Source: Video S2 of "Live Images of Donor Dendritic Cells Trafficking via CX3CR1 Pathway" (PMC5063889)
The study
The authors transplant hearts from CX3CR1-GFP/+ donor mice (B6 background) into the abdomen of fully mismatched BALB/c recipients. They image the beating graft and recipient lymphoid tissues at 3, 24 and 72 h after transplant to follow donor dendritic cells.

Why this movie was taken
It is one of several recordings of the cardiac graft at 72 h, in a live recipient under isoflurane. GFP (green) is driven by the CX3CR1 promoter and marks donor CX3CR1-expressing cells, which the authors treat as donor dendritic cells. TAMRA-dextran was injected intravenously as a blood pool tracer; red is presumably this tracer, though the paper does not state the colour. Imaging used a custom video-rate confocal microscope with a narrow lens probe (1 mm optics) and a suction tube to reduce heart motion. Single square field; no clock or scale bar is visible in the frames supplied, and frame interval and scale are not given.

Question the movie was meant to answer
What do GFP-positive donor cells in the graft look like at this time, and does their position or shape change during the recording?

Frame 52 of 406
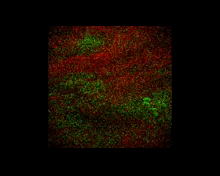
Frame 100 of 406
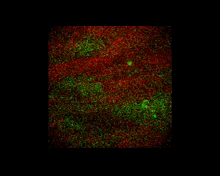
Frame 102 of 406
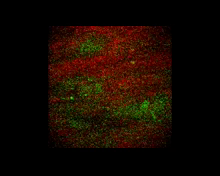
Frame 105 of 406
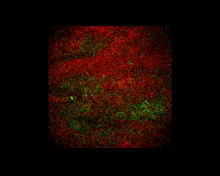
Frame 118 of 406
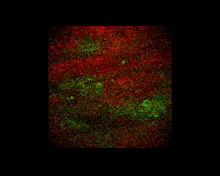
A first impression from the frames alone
One donor-type cell moves stop-and-go through the graft, then slows and is held at a vessel fork. Seen: the cell emerges near frame 38, halts between about frames 62 and 82, and travels several of its own widths relative to the stationary resident cell. It slows near the fork by about frame 170, then mostly rocks. Known: CX3CR1-positive monocytes patrol endothelium in other settings, and CX3CR1 does not identify dendritic cells. Inference: this could be patrolling followed by adhesion, mechanical lodging at a branch, or interstitial migration ending in a perivascular niche. The contrast with the immobile GFP-positive cells suggests at least two behaviours among cells sharing one reporter.

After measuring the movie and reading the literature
Donor cell slows at vessel fork, still rocking
In one recording of a beating transplanted mouse heart, one round donor cell drifts along a vessel-like path, pauses, then nearly stops at a fork, where each heartbeat rocks it about three times as far as the measured tissue around it; why is not known.

What cannot be tested comes first: there is no frame interval, endothelial label, depth stack or phenotype, so the cause of this behaviour stays inferred.

What is seen is one travelling donor cell in one of five movies. The small round GFP-positive cell moves about 32 pixels, nine apparent widths, while neighbours stay put. Four separate tissue registrations agree, and the kymograph is one continuous line. It pauses at frames 61-82, moves on, slows sharply near frame 150 and creeps until about 250. The pause is clear locally but adds little to a whole-track fit. A scan that finds this cell finds no other traveller among 38 spot tracks in the other four movies. The source legend already reports right-to-left movement; pause, slowing and rocking are not in its text or figures.

'Held' needs qualifying. After slowing, the cell rocks with each beat by 1.3-1.75 pixels in amplitude, against 0.45-0.48 in adjoining tissue. Injected motion and implanted spots show the method would not create that gap. Evidence against a simple flow reading: tissue to the right moves up to 1.1 pixels, so another depth layer could contribute.

S3 shows the same field with one compact cell 42 pixels further along the band and none at the fork. Red texture and a steadily shortening beat period suggest S3 and S4 were later. If this is the same cell, as the legends imply, the stop was temporary. It rocks little in S3, but 2.2 times its tissue in S4, so I drop any claim of progressive firm arrest.

Timing is uncertain. Fig 2 and Fig 3 carry 9-second and 8-minute labels for the S1 and S5 fields; matched to clip lengths they imply about 8.3 or 2.6 frames per second, while video rate would be 30. The cell then travels 290, 92 or 1040 micrometres per minute. Patrolling monocytes make about 12-36. All candidates exceed this, but the slowest only 2.5-8-fold. Slow rolling or hindered transport with weak contact is the best reading at about 50%; crawling, interstitial movement and loose trapping remain. The cell stops beside the main dextran band, so a luminal position is unproved.

The reader's two behaviours amount to one mover among resident cells sharing a reporter. Rolling and crawling in cardiac vessels are known, as is rapid loss of donor dendritic cells from grafts. What is left as new is one measured track of a donor cell slowing, still rocking, at a graft vessel fork. The search was limited and Jung 2013 could not be opened.

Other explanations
1. Active crawling or patrolling, then adhesion (20%). For: stop-and-go; patrolling monocytes described in mouse heart. Against: speed at every candidate clock, round shape, excess rocking.
2. Interstitial migration to a perivascular site (12%). For: 'in myocyte' legend, dark wedge; neutrophils in heart tissue reported at 1.09 um/s, near the slowest-clock estimate. Against: round shape, rocking.
3. Loose mechanical trapping at a branch (13%). For: position. Against: creep to about frame 250 and probable later relocation; tight lodging is disfavoured by rocking.
4. Stage drift, suction slip or non-rigid deformation as the cause of travel (2%): four patch registrations and fixed landmarks.
5. Several cells crossing focus (3%): continuous track and constant size; identity is interpolated across about frames 105-115 only.
6. Excess rocking from another tissue depth rather than flow: open, and independent of the travel. Tissue amplitude varies regionally from 0.2 to 1.1 px.

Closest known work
Nearest: PMC5063889 (source, opened) reports this cell moving right to left. Left as new: the measured pause, slowing at the fork and rocking of this one cell.
PMC7010807 (opened in passages): rolling and crawling leukocytes in cardiac vessels, CX3CR1+ patrolling monocytes in mouse heart, and graft imaging of donor DCs. Same class; no donor cell halted at a fork in passages read.
PMC6901937 (opened in passages): rolling leukocytes in cardiac capillaries; not graft-derived cells.
PMC5742122 (opened in passages): patrolling at about 12 (microvessels) and 36 (arteries) um/min, and how to separate rolling from patrolling; no grafts in passages read.
PMC11367956 (opened in passages): real-time heart imaging of flowing and crawling neutrophils; tissue migration 1.09 um/s; no graft.
PMC4999515 (opened in passages): donor DCs rapidly replaced by recipient DCs in heart grafts; no donor-cell tracks.
PMC3834270 (Jung 2013, related platform): tried, not in the collection, untested.

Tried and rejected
Drift or suction slip as cause of travel. Duplicate frames: none. Tracker bias as cause of the rocking: rejected by injected motion and implanted spots; the S3 ratio of 1.4-1.5 is near the bias level. My first clock of 15-30 frames/s: withdrawn, because Fig 2 and Fig 3 time labels suggest 8.3 or 2.6 and the beat can be aliased (at 8.3 frames/s, 144 or 356 beats/min). Stepwise firming of attachment: contradicted by S4. First mover scan: failed its positive control at the 12 px cut, replaced. Shape change at arrest: none measurable. Green texture as an order test for S2 and S3: uninformative. First spectrum run failed on a software argument, rerun.

